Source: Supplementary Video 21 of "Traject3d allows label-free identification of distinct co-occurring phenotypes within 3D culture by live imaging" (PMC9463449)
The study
Human PC3 prostate cancer cells and derived sublines are plated as single cells on a thin Matrigel layer and imaged by phase contrast (IncuCyte, 10x) every hour. Software tracks each object, assigns it one of sixteen states (A-P) by size, shape and movement, and groups objects with similar state sequences into 23 trajectories.

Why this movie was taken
One animation was made per trajectory; this is trajectory 21. Left to right: state motif (letter height is the proportion of objects in that state, 12 h bins); state map (principal component analysis; outlines are representative shapes, lines are transitions, circles are staying in a state, grey is proportion); phase-contrast field with a computer-selected representative object, its outline coloured by state; plot of Area (red), Displacement (green) and DistanceTraveled (blue) against frame number. No fluorescent marker. The clock runs from 1 to 96 hrs. The subline or treatment of the field shown is not stated; no scale bar is visible.

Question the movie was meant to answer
How do state, size, shape and movement of objects in this trajectory behave over time?

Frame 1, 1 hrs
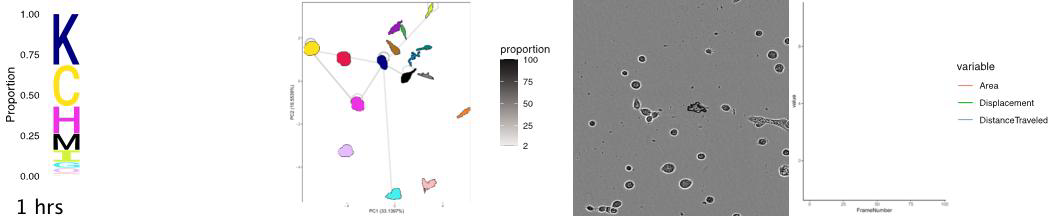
PC3 cells are metastatic prostate carcinoma cells. Here they have been seeded singly onto Matrigel, a basement-membrane gel rich in laminin and collagen IV. In other work, cells in such cultures grip the matrix through integrins. They then either keep strong cortical tension and cell-cell adhesion, dividing into compact round acini, or polarise their actin, spread and crawl out as spindles. The balance between these behaviours, set by contractility, adhesion and proliferation, should show in outline and movement without any label. The experiment follows it for four days in objects grouped as trajectory 21.

At this first hour most cells are still rounded, separate and haloed in phase contrast, as expected of cells that have barely begun to engage the matrix. A few touch as small groups, and one elongated body at the field's edge is already spread. The tracked object is different: a broad, ragged-edged body whose outline seems to match state M, possibly a spreading cell or a small clump, though debris cannot be excluded from one frame.

The wider group is mixed: compact K leads at about a third, followed by rounded C, then H and M. The map's main links join K, C and H, suggesting interchange among compact shapes. The plot is still empty, so growth and motility cannot yet be judged.

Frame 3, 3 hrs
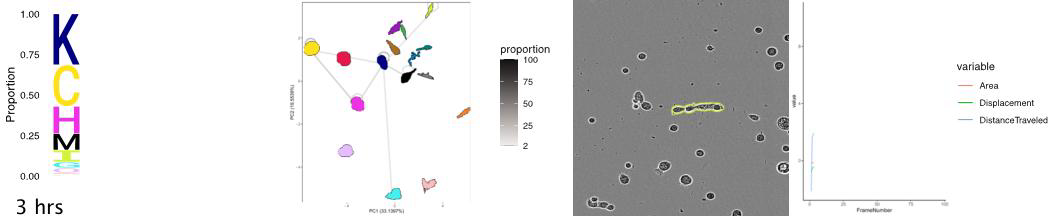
The cells are now gripping the matrix and linking end to end, so the tracked object grows by recruiting neighbours, too fast for proliferation. By 2 hrs the ragged body has joined the rounded cell beside it. By 3 hrs it is a longer chain with several cell bodies and about half as large again; the added ones probably came from the neighbouring string, which reaches toward it at 2 hrs and is shorter an hour later. Its outline now matches elongated state I, so my earlier debris possibility looks unlikely. Protrusive, actin-driven crawling and cell-cell adhesion probably underlie this, though contact alone could make the software count separate cells as one.

Shape is also reversible: the spread body near the edge is replaced by a large rounded body and a small pointed cell, suggesting retraction or separation. The early DistanceTraveled rise cannot be credited to this joining, because other trajectories in the study show the same early peak; a shift of the whole field or plate probably contributes. The group motif is unchanged, as expected within one 12 h bin.

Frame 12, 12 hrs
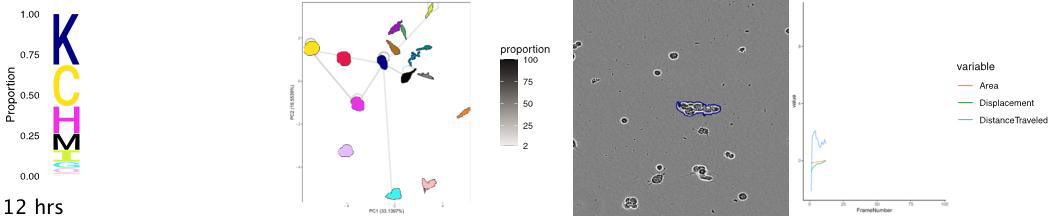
The chain is now pulling itself together: its cells stay joined while the whole shortens and thickens into a lumpy cluster. Recruitment came first and was loose. By 4 hrs the chain had taken in the neighbouring group with its large rounded cell. At 6 hrs that end was separate, making the tracked object briefly K; it was linked at 7 hrs, the rounded cell was apart at 8 hrs, and it was joined again at 9 hrs. The thin bridge then shortens and cell bodies crowd side by side, so the outlined body is about a quarter smaller at 11 hrs than at 5 hrs, and I turns back to K by 12 hrs without clear loss of cells. Actomyosin tension acting through cell-cell contacts probably drives this, with cells crawling over one another. In other work PC3 cells lack alpha-catenin and need N-cadherin to move as groups in Matrigel (PMC3554680), so mature epithelial junctions should not be assumed.

The plotted Area stays nearly flat while this object swells and shrinks, so the traces are probably averages over the trajectory.

Proliferation probably begins nearby: two small round cells become doublets at 6 and 7 hrs. One looks multi-lobed by 12 hrs, too soon for another typical cycle, so blebbing or fragmentation is possible. The motif is unchanged.

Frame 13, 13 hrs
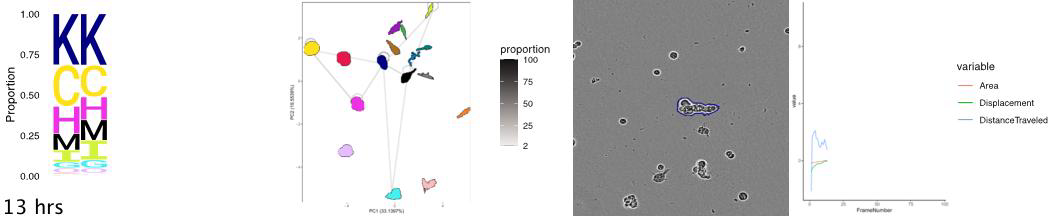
The group as a whole is loosening slightly from its rounded forms. In the new 12 h bin, compact K still holds about a third, but rounded C and H lose share while M and elongated I gain. The map already joined K to I and to G; it now adds links between I and M and between M and G, so pointed and elongated members exchange among themselves as well as with compact ones. As cells engage laminin and collagen through integrins, actin-driven protrusion probably overcomes cortical rounding in some of them; end-to-end joining, as in the tracked chain, would give the same shift. Because the bin pools many hours, this is not a sudden switch at 13 hrs.

The tracked cluster keeps contracting unevenly: its cells bunch at one end and leave a narrower tail, still scored K. Tension through cell-cell contacts may be pulling that end together, though one hour cannot show whether the tail will be drawn in. Neighbouring cells barely change.

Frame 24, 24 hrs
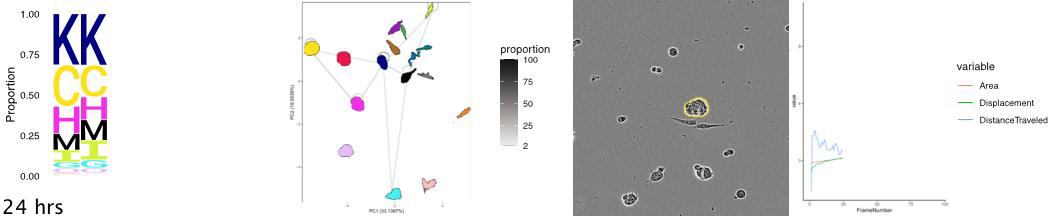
The tracked cluster finishes compacting into one rounded, multicellular body. The tail does get drawn in: by 15 hrs cell bodies are spread more evenly along the cluster, and by 17 hrs most are massed centrally. A lobe stays at the opposite end, held by a neck at 19 to 20 hrs, then is pulled in by 24 hrs. The outlined body is now little more than half its size at 5 hrs, so this is tightening, not growth. The state wavers as it happens, mostly K with an hour of G at 14 hrs, then C, K, H and C from 21 to 24 hrs, so C is not yet secure. Cortical tension and tension at cell contacts probably minimise exposed surface, like tissue surface tension in other aggregates.

Just beside it, PC3 cells do the opposite. The small clump that came from the doublet first seen at 6 hrs sends out a long process by 15 hrs; by 19 hrs it is two spindle cells pointing in opposite directions, probably that doublet's daughters. One briefly rounds up at 21 hrs, and both are long again, end to end, by 22 to 24 hrs. They probably favour matrix adhesion and polarised actin over cohesion.

A nearby ragged group also rounds up, while another extends and withdraws protrusions. The motif is unchanged within its bin.

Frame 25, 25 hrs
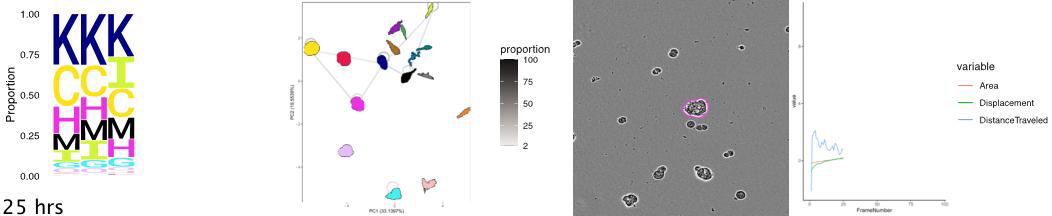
The trajectory's members are shifting further from rounding toward elongation as the third 12 h bin opens. K still leads but falls to a little over a quarter, while elongated I rises to about a fifth and overtakes C, and H shrinks. The map loses its links to G, while G's own circle remains, so fewer members now exchange with it. More cells are probably sustaining polarised protrusion, or joining end to end, though the pooled bin cannot separate these or date the change to this hour.

The local cells run against that trend. The two spindles beside the tracked cluster lose their long processes within an hour and are replaced by three small, rounded bodies, one alone and two touching. One spindle has probably rounded and divided, leaving the touching pair, although cleavage itself falls between frames. The single round body may be the other spindle releasing its matrix adhesions or entering mitosis. The spindle form was therefore temporary. The cluster stays cohesive but becomes slightly more lobed, moving from C to H, so its rounding was not final.

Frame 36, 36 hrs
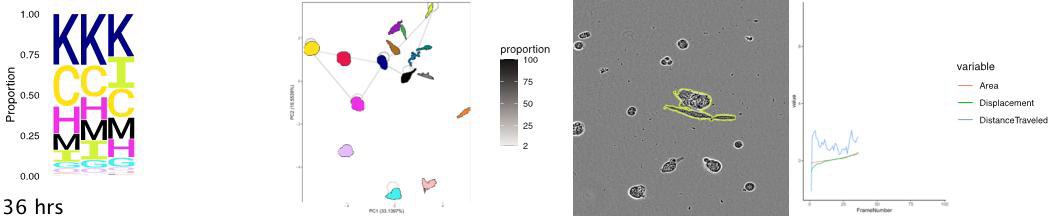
The spindle cells next to the tracked cluster re-engage the matrix, and the cluster itself begins to lose its roundness. By 26 hrs the three rounded bodies have all put out processes again, and by 27 hrs they form an end-to-end row of spindles. Rounding and respreading within about an hour, with one cell gained, fits mitosis of at least one spindle.

The cluster rounds to C at 28 to 29 hrs, then bulges at 30 hrs and pushes out a lobe by 31 hrs that becomes a ragged, protrusive end at 32 hrs. By 36 hrs the whole body is longer and somewhat larger. Actin-driven spreading probably now competes with tension at cell contacts, and proliferation may add to its size.

Its switches to I at 30 to 31 hrs and again at 36 hrs, with K and one hour of M between, mostly reflect the outline including or excluding the adjacent spindles; stable fusion is not shown. The DistanceTraveled peak near 31 hrs falls in the same hour in other trajectories, so it is not evidence that this object moved.

Nearby, one group repeatedly extends and retracts while another stays compact. The motif is unchanged.

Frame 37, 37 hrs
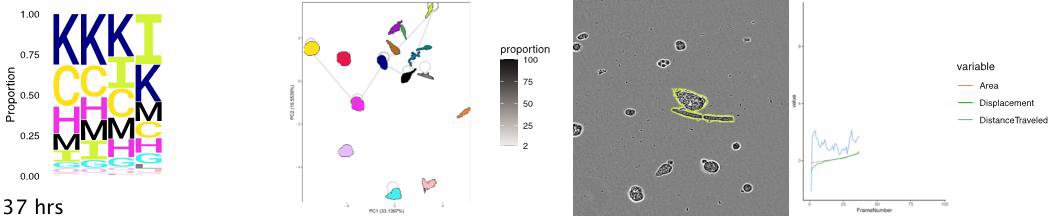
Elongated or joined bodies are now the commonest single form in the trajectory. In the fourth 12 h bin, state I rises from about a fifth to nearly a third and overtakes K, while C falls to about a tenth, H shrinks slightly and M holds; K, C and H together still make up about two-fifths. The map loses the direct C-K link but keeps C-H and H-K, so rounded members probably now exchange mainly through H. Sustained adhesion and actin-driven spreading may be overcoming cortical rounding. However, the tracked object shows that I can also mean a cluster outlined together with neighbouring spindles, so the shift need not mean that single cells are becoming invasive.

That object remains I for a second hour: the cluster keeps a tapered end, and the spindle row beside it shortens slightly, its cells probably sliding together. Contact is more persistent, but cohesion is still unproven. A nearby group loses its thin process and draws out at its other end, while its neighbour stays compact.

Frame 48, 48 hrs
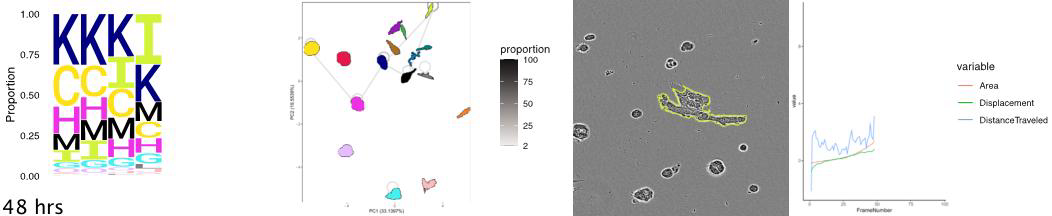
The cluster and its adjacent spindle cells are becoming one spread, invasive-looking sheet rather than a rounded body with neighbours. The spindle row lengthens and slides along the cluster by 39 hrs. At 41 hrs one thin cell lies outside the outline, while a haloed round body appears where row and cluster meet. It is gone by 42 hrs, when row and cluster are outlined together as M for one hour, and by 43 hrs the object is I again with a thicker, continuous row. Brief mitotic rounding could explain this, but no daughters are resolved.

From 43 hrs the contact widens and the cluster turns angular; by 46 to 48 hrs it is flatter, with ragged, spiky protrusions, and the joined outline is nearly half as large again as at 37 hrs. Actin-driven spreading on the matrix probably now outcompetes tension at cell contacts. Contact kept for several hours makes real cohesion likelier than I allowed at 37 hrs. The trajectory's average Area also begins to climb from about 40 hrs, so this member's enlargement is probably not exceptional.

Nearby, a pointed clump extends a thin process, then narrows into two unequal bodies, while another absorbs its side bud and stays round, so spreading is not field-wide. The motif is unchanged.

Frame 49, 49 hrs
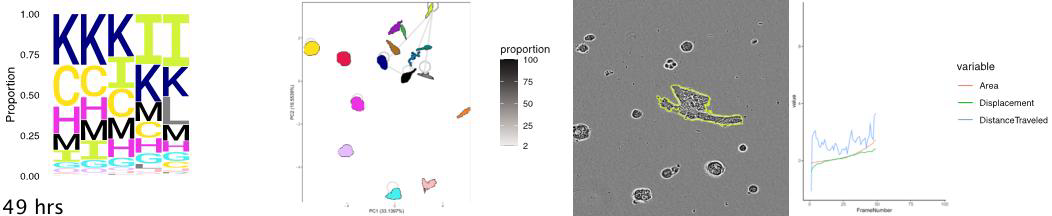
The trajectory's members are leaving their roundest forms, and a further spread state appears. In the fifth 12 h bin, I still leads at about a third, but L jumps from a few percent to roughly a sixth, while K slips to a little under a fifth, M and H shrink and C falls to about a twentieth. The map drops its C-H and H-K links, and the remaining lines join I to K, M and L, with K still linked to M, so members now exchange mainly among pointed, elongated and irregular shapes. L's ragged outline suggests multicellular bodies putting out several protrusions, probably as integrin-based spreading, joining and proliferation add up. The bin pools 12 h, so this is not a sudden switch.

The tracked body, still I, fits this direction: the cluster presses more fully against the spindle row, their boundary is harder to see, and pointed ends persist. Its outlined size hardly changes within the hour, so this is rearrangement at the contact. Nearby compact clusters stay round.

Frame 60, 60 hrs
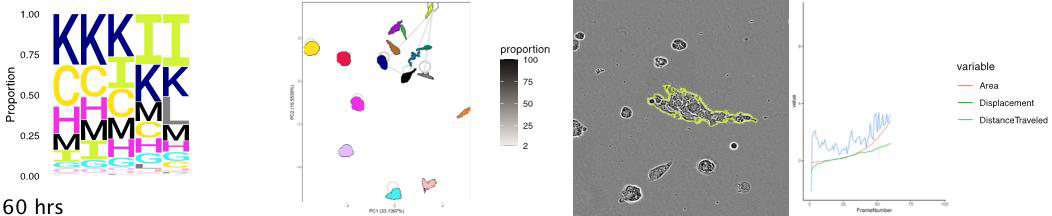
The cluster and its spindle row now behave as one cohesive, invasive mass. The cleft between them fills by 53 hrs, and by 55 hrs cell bodies pack continuously across the former boundary. Neighbour attachments probably hold while cells at both ends pull on the matrix through actin protrusions and integrins; in other work PC3 cells migrate more efficiently through Matrigel as clusters than singly, depending on N-cadherin (PMC3554680). Ragged spikes extend along the flank around 56 hrs, and the far spindle end draws out a long, thin process by 57 to 58 hrs; at 60 hrs its tip cell body hangs on a narrow neck, as if a leader is pulling away without detaching. A large round body, bigger than its neighbours, stands out inside the packed mass from 58 hrs; what it is cannot be told without a label.

A cell at the opposite end rounds at 51 hrs and respreads by 53 hrs; two small round bodies sit there at 60 hrs. Division is plausible but unresolved. The I marking is missing at 55 and 57 hrs, probably because the mass is then briefly scored L.

Nearby, a small haloed cell pales and swells into a granular ghost between 58 and 59 hrs, probably dying by lysis. The two-bodied clump becomes one tapered spindle by 60 hrs, while a compact cluster stays round. The motif is unchanged.

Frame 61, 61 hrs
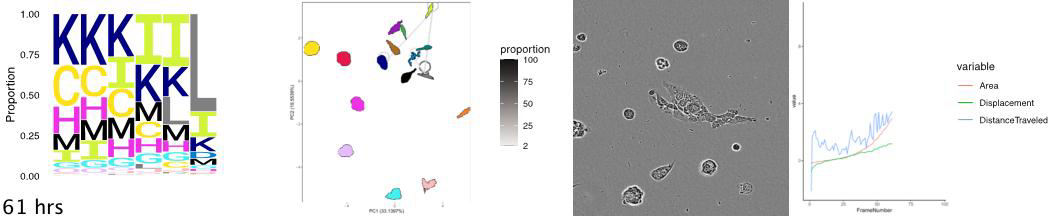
The trajectory's members converge on the spread, irregular form they had only begun to enter. In the sixth 12 h bin, L jumps from roughly a sixth to about three-fifths, I falls to under a fifth, K shrinks to about a tenth, and C and H virtually disappear, while a little D appears. L's own circle stands out on the map as most links among compact shapes are gone, so members now probably stay in L rather than pass through it. Continued joining, proliferation and integrin-based spreading could together carry many multicellular bodies past L's size and shape range, although the bin pools 12 h.

The tracked mass itself barely reorganises: its packed body and spiky flank persist, and its leading end has drawn its tip cell back into a continuous, tapering file. Its outline again loses I's marking, as it did for single hours at 55 and 57 hrs, probably because it is now scored L. That looks like a body hovering at, then crossing, a class boundary, not a sudden change in behaviour. Nearby compact clusters remain round.

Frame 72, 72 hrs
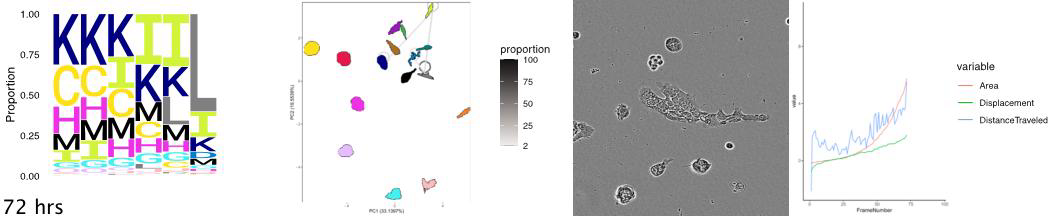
The invasive mass keeps spreading while its leading cells break away and come back. At the thin end the front cells pull off: a gap opens in the file at 62 hrs, one tip cell lies apart at 63 hrs, and a two-celled spindle is clearly separate at 64 hrs. They are in line again by 65 hrs; a narrow thread holds the tip at 66 hrs, a long straight process at 68 hrs, and the tip stands almost free at 70 to 71 hrs before the row is continuous at 72 hrs. Leaders therefore detach for an hour or two and rejoin, probably because contacts here are weak and readily remade, as might be expected of PC3 cells, which lack alpha-catenin in other work (PMC3554680).

At the broad end, a round tip cell at 61 hrs has respread by 63 hrs. The single-file prong beneath it thickens into a flat, many-celled lobe by 72 hrs, still separated from its neighbouring prong by a cleft. The mass covers roughly a fifth more ground at 72 than at 64 hrs, probably by proliferation and integrin-based spreading together; the trajectory's average Area climbs steeply over the same hours.

A cell beside the file is round from 66 to 71 hrs and gone by 72 hrs, when pointed protrusions occupy the flank. Prolonged mitosis with respreading is possible, as is death or detachment; no daughters are resolved.

Nearby, a small lobed cluster stays compact and round. The motif is unchanged within its bin.

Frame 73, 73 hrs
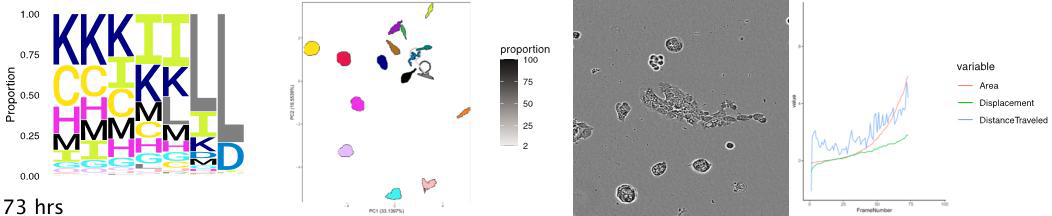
The trajectory's members have now all but abandoned compact and simply elongated forms. In the seventh 12 h bin, L rises from about three-fifths to nearly four-fifths and D from a few percent to about a sixth, while I, K and M essentially disappear. The map loses its lines to I but keeps L's circle and an L-D link, so members mostly stay in L, with some moving on to D. Continued proliferation, joining and integrin-based spreading could make large multicellular bodies unlikely to return to compact states, although the bin pools 12 h.

The tracked mass stays cohesive: its broad end remains packed and its file of spindles still reaches outward, beaded with narrow necks. Small bodies now stand off the file's flank, close to where the long-rounded cell had been, which makes a completed division there somewhat more plausible than death. Nearby, a tailed clump rounds up within the hour, probably by releasing adhesions and contracting, while a small cluster beside the broad end turns lobed, so shape remains reversible in smaller bodies.

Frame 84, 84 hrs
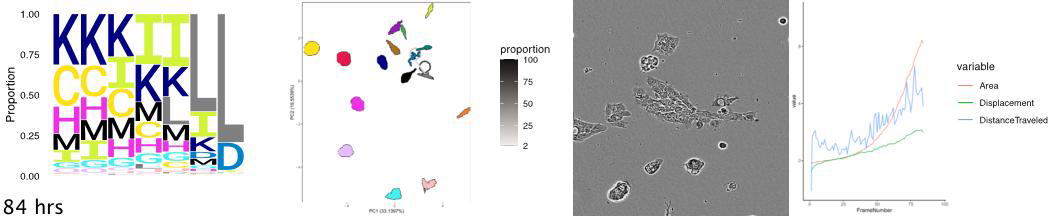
The mass keeps spreading as a cohesive sheet, while cells at its thin end branch sideways and enclose spaces. The broad end holds its two packed prongs and persistent cleft. A cell at one prong tip is round at 77 to 78 hrs and no longer evident by 79 hrs, consistent with brief mitosis, though no daughters are resolved.

Along the spindle file, a small side group stands apart at 74 to 76 hrs, is linked again by 77 hrs and extends long processes by 79 hrs. By 80 to 81 hrs it surrounds a bright, sharply rimmed round space, which changes shape at 82 hrs and is still there at 84 hrs; a similar smooth-edged space sits in the large sheet at the field's edge from about 78 hrs. A gap ringed by bridging cells, a large vacuole or a lumen-like pocket could all look like this. At 84 hrs the side group lies beside the file, seemingly linked only through a rounded cell. Polarised actin protrusion and weak contacts probably let these cells bridge and partly peel away; full escape is not shown.

The trajectory's average Area climbs steeply. The DistanceTraveled spike near 77 hrs recurs in other trajectories, so it probably reflects a shift of field or plate, not cell movement.

Nearby, several previously compact clusters turn ragged or angular, so spreading is now commoner in the field, though one lobed cluster stays round. The motif is unchanged.

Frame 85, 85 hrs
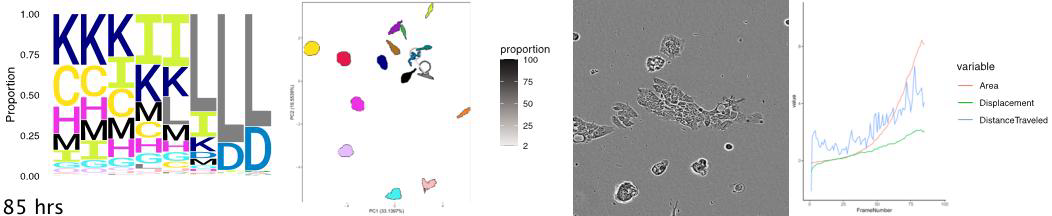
The trajectory's members continue moving from irregular L to D rather than back toward compact forms. In the eighth and last 12 h bin, D rises from about a sixth to just over a quarter, while L falls from almost four-fifths to roughly two-thirds. L's circle persists on the map, so most members still stay in L. The tracked object suggests that proliferation, joining and integrin-based spreading probably carry the largest or most branched bodies into D, although the bin pools 12 h and does not mark a switch at this hour.

The tracked mass stays cohesive, with its broad end still packed. Along the spindle file, the side cells now lie closer to the main row, still around their smooth-edged space, giving that end a thicker, ragged form; contacts that were kept or quickly remade probably let them be drawn back, which weakens the case for escape. Nearby, a ragged cluster becomes rounder, so spreading remains reversible in smaller bodies.

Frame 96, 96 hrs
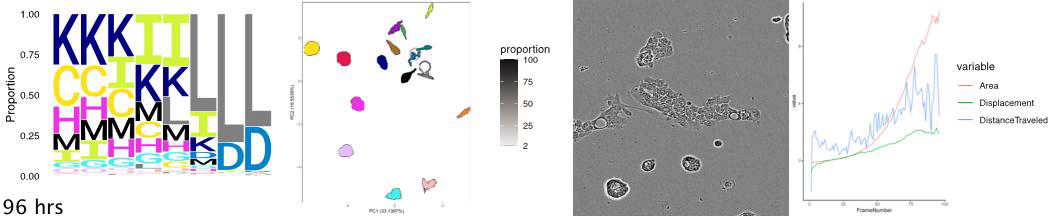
The mass now reaches a second large sheet through the small group between them, the kind of joining that can carry an object from L to D. The small group connects to the distant sheet by 89 hrs. At 94 hrs one D-marked outline spans all three, and the view recentres. By 95 hrs the original mass is outlined alone in a different state, and at 96 hrs thin processes still bridge the gap. D here is therefore a one-hour call on a slender bridge. Polarised protrusions and new cell-cell contacts probably make this link, though stable fusion is not shown.

The broad end changes too: the tips of its two prongs meet from 86 hrs, so the long-standing cleft becomes an enclosed slit that shrinks to a small remnant by 96 hrs. Further smooth-edged spaces open along the flank from 87 hrs and near the thin end by 94 to 95 hrs, and the older one in the second sheet enlarges. Closing gaps, large vacuoles or lumen-like pockets are possible.

Nearby, two clusters, one formerly round and haloed, merge into a flatter, ragged body, while a ragged one rounds up by 89 hrs: both behaviours persist to the end.

The trajectory's average Area wavers near its high from about 91 hrs, and average Displacement has been flat since about 80 hrs. The motif is unchanged.

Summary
PC3 cells grip Matrigel, stick to neighbours and divide. Their outline probably reflects cortical and contact tension competing with integrin-based, actin-driven spreading. No molecule was labelled, so these mechanisms are inferred. In other work PC3 cells lack alpha-catenin and rely on N-cadherin to migrate as clusters (PMC3554680), so cohesive but easily broken contacts would be expected.

At 1 hrs most cells are round and separate. By 3 to 4 hrs the tracked object grows by joining neighbours into a chain. Tension seems to win first: the chain tightens to little more than half its outlined size between 5 and 24 hrs and becomes a rounded cluster (I to K, wavering to C). Two spindle cells beside it become three round bodies at 25 hrs and respread by 26 hrs, suggesting division. From 30 to 48 hrs the cluster protrudes and joins these spindles, with early switches to I partly an outlining effect. By 55 hrs the parts form one cohesive mass. It goes on spreading; its leading cells detach at 62 to 64 hrs and rejoin, and it contacts a second sheet at 89 to 96 hrs. Some nearby clusters stay compact throughout, while others spread or round up again, and one nearby cell probably dies at 58 to 59 hrs.

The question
The movie answers it partly. State composition is clear: compact K, C and H dominate until 24 hrs, I leads in the bins from 37 to 60 hrs, L takes over by 61 hrs, and D reaches just over a quarter by 85 hrs. Shape moves from rounded to elongated to large and irregular. The traces do not follow this object, so they are probably trajectory averages. Area stays nearly flat to about 40 hrs, climbs steeply from about 60 hrs and wavers after about 91 hrs. Displacement rises gradually and flattens after about 80 hrs. In trajectories 1, 12, 20 and 22, on the same axes, both stay nearly flat, so this rise is a real distinction. DistanceTraveled falls to about 24 hrs, then rises overall, but its peaks near 3, 11, 20, 31 and 77 hrs recur in those other trajectories and probably reflect field or plate shifts. Movement is least certain, also because joining shifts the centroid. One representative cannot show variation, or separate proliferation from joining.

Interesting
1. Compaction precedes invasion (5 to 24 hrs, then 30 to 55 hrs). In other work PC-3 spheroids also form round and later switch spontaneously to an invasive form, at about 10 to 13 days in thicker Matrigel (PMC2862707); whether this is the same switch, sooner, is unknown. Test by blocking contractility or N-cadherin during each phase, and count how many members compact first.

2. Leaders at the thin end break off for an hour or two (62 to 64 hrs, nearly again at 70 to 71 hrs) and rejoin, and side cells return by 85 hrs. Contacts may be weak but quickly remade, or the matrix track may guide cells back. I am confident of the behaviour, less of the cause. Test with cadherin and actin reporters, alpha-catenin re-expression, and traction measurements.

3. Smooth-edged spaces appear in the second sheet from about 78 hrs, in the side group from 80 hrs and along the mass from 87 hrs. They could be gaps, vacuoles or lumen-like pockets; the prong cleft that closes into a slit from 86 hrs shows that at least one arises by enclosure. Confidence in the others' identity is low. Test with confocal stacks using membrane, nuclear, polarity and death markers.

